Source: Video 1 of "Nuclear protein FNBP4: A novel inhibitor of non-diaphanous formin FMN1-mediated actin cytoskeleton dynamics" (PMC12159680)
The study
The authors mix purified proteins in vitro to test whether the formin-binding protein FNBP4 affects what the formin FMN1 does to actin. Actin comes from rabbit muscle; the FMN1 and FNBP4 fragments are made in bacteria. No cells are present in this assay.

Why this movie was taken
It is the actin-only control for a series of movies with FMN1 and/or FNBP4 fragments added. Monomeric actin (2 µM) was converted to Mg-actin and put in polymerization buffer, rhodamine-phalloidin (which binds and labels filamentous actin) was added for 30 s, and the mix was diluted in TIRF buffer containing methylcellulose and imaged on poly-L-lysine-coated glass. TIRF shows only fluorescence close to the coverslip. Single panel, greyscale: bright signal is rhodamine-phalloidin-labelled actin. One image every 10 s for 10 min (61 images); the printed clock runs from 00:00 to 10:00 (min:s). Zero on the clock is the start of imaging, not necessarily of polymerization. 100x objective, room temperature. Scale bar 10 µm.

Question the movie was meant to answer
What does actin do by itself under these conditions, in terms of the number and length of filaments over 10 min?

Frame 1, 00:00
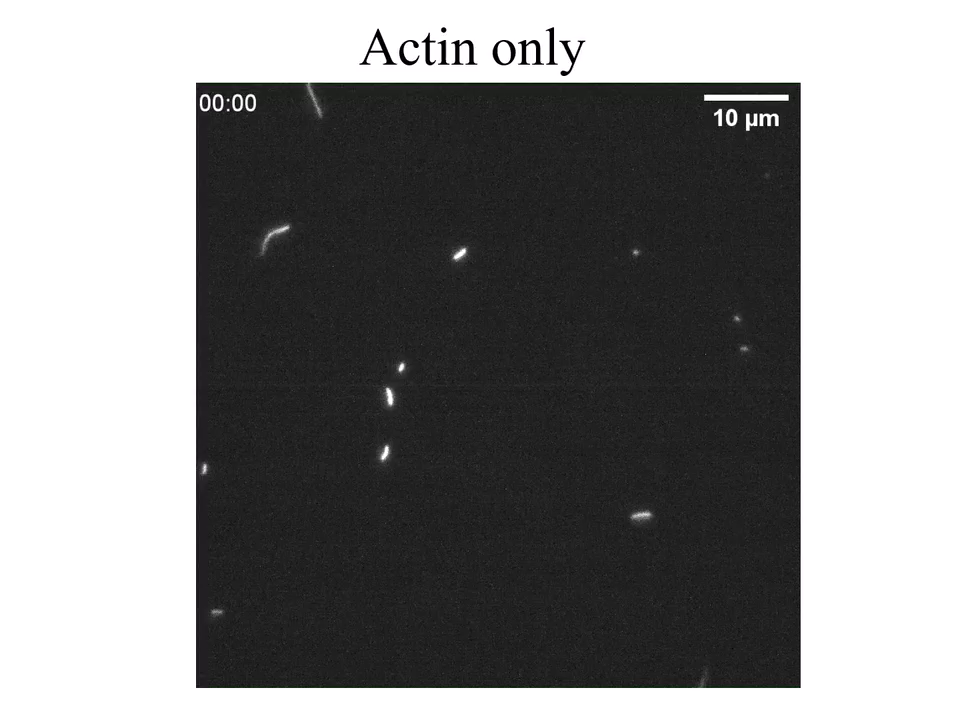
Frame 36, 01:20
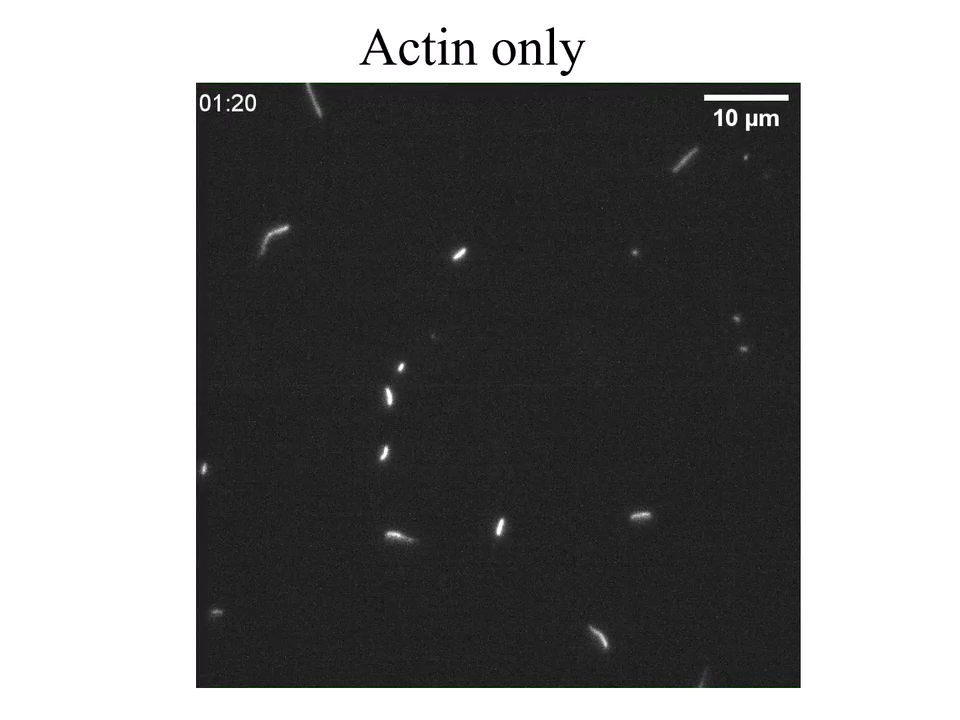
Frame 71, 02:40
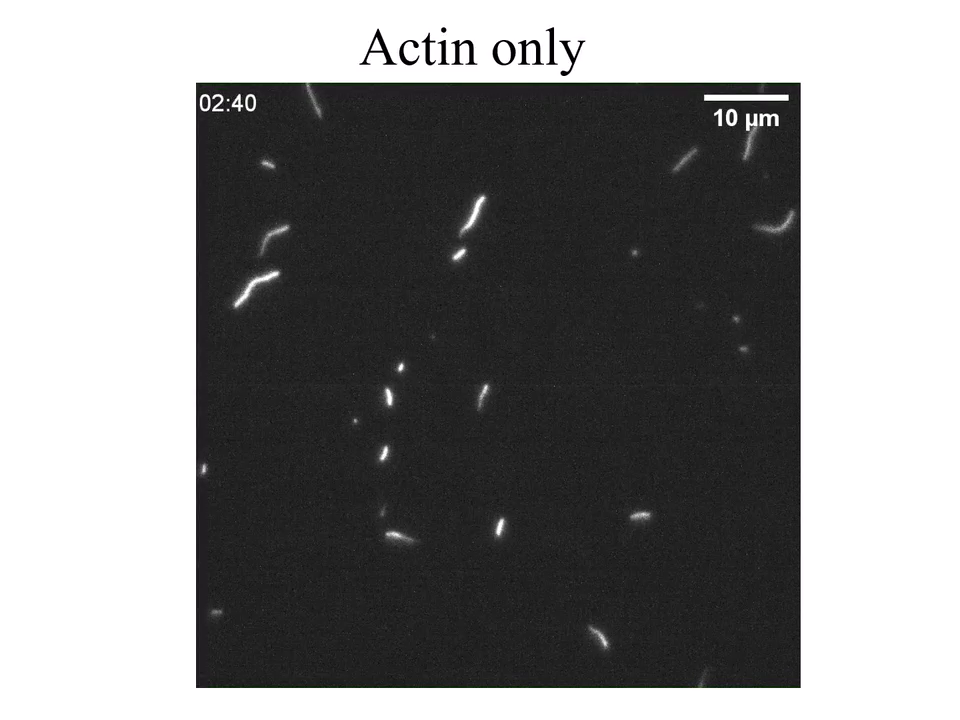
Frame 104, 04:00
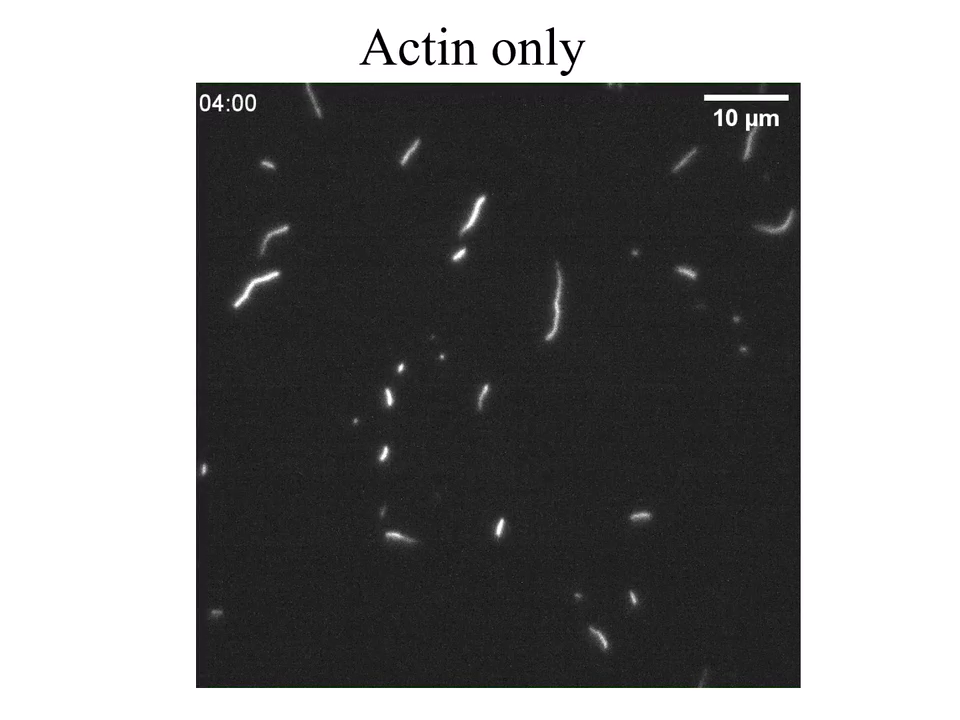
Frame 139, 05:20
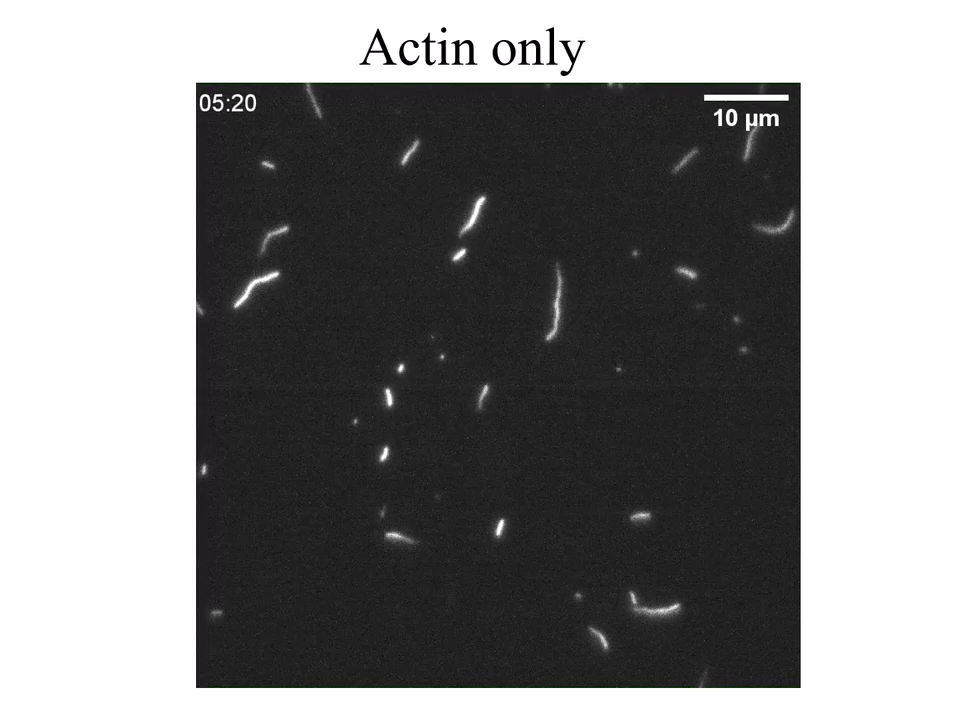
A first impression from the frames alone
Number rises with no measurable elongation: the assay reads capture of preassembled polymer. Seen: structures rise from about 14 to roughly 50, each appearing or extending within one 10 s image gap, and then keep their length with no shrinkage or detachment. Established: barbed ends at 2 µM actin or less add about 20 subunits per second or fewer, far below the 70 to 200 these jumps would require. Inference: number and length here reflect assembly before imaging multiplied by landing efficiency. Formin or FNBP4 effects scored this way could be effects on pre-imaging assembly, bundling or surface capture. Growth without label could still be missed.

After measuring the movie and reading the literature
Actin filaments land ready-made; little sign of growth
In this actin-only control, filaments drop onto the glass at near full size and 21 of 21 measurable ones then keep their length, so the rising count records capture of filaments built off the glass rather than growth on it.

Two decisive tests are missing. Nobody landed identical, ready-made filaments with and without FMN1 or FNBP4, and there is no movie with labelled monomer. Capture effects and unlabelled growth therefore cannot be judged here.

What can be judged is how filaments appear. At 2 uM actin a free barbed end adds about 20 subunits per second (established), roughly half a micrometre per image here; a comparable assay measured 13.7. In this control, 21 of 21 isolated filaments changed by less than 0.36 um, median 0.011 +/- 0.018 subunits per second, with code that recovers simulated rates from 0.02 to 20. Meanwhile objects rise from 14 to 46 without measurable drift. Of 42 final components, 31 were laid down in one step. Of the other 11, seven contain a small piece that becomes a whole filament in one later interval and then holds, and four are neighbours landing against each other. Four of the extensions would need 103 to 312 subunits per second as growth. This is polymer being caught and lying down.

The sister movies mostly agree: 76 of 81 tracks hold their length. Five do not, one in Video 2, three in Video 4 and one in Video 5. In the two largest, an end that was dim at the start brightens, gradually in one and with a jump in the other. A raised tail settling fits, but late labelling or slow growth of a dim end is not excluded. Video 4 also has a small positive median slope, and its later arrivals are longer.

The protocol explains the main pattern: actin is put in polymerization buffer, labelled with phalloidin for 30 s, and all of it is diluted over poly-L-lysine glass in methylcellulose. Whether assembly had ended before the clock started is less certain. Landed length does not rise with time in the control (0.08 um/min, CI -0.15 to 0.30), yet slow growth or new nuclei in solution would escape this test.

The first reader's seen part is confirmed; the wider inference is only partly supported. Counts depend on capture, but nothing shows that FMN1 or FNBP4 changes capture, and the paper's bulk pyrene assays agree with its counts. The paper reports end-point number only; Fig. S2 could be read only as a legend. Counting preassembled phalloidin-labelled filaments is accepted practice, done as a snapshot in the FHOD3 study. What is left is a caution against reading these time-lapses as live nucleation.

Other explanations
1) Labelled growth in place at the expected rate: 0 of 21 tracks; the code would see it. <1%.
2) Growth in place without label, or labelled late: not excluded. 11 ends show no brightening beyond them in the control, but the gradual brightening of a dim end in Video 4 could be this as well as a raised tail settling. About 20%.
3) Growth in solution during the movie, then landing: control flat, upper limit 0.30 um/min; Video 4 positive, one of six tests. About 30%.
4) Surface nucleation and full growth within 10 s: needs about 100-310 subunits/s then an abrupt stop. <2%.
5) Focus, drift or display change: drift, background and existing filaments are stable in the control. <2%.
6) The formin effect on number is only a capture effect: untested. The paper's pyrene assays agree in direction with its counts. About 10%.

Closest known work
Nearest: PMC11507729 (opened), FHOD3 nucleation test: 4 uM actin assembled, diluted in Alexa488-phalloidin to 5 nM and filaments per field counted by TIRF. Same: counts of preassembled, phalloidin-labelled polymer on glass. Different: openly a snapshot; growth measured separately with labelled monomer on NEM-myosin tethers. What is left as new: only the measurement that this paper's time-lapses, described as polymerization, are landing curves.
PMC12305204 (opened): methylcellulose presses rhodamine-phalloidin filaments to glass; preformed by design.
PMC10216264 (opened): real TIRF elongation about 13.7 subunits/s.
PMC4375888 (opened): side-binding proteins change end growth; no polylysine test found.
PMC6126924 (opened): rhodamine-phalloidin filaments imaged for annealing length.

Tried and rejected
Area-gain runs as growth: 5 of 42 control components flagged, all five viewed and step-and-hold; in sister movies most flagged ones viewed were rims, crossings or steps, but not all flagged ones were viewed. Pixel loss as detachment: rims in the control; candidate losses in Videos 3 (29) and 7 (3) were not checked, so no-detachment is claimed for the control only. The five length outliers: profiled, not explained away. Front-loaded landing in Videos 2 and 3 (KS p<0.01) as a capture-rate effect: one field per condition, unknown loading times, so not used. Literature searches for this landing problem in formin nucleation assays found none; they cover titles and abstracts only.

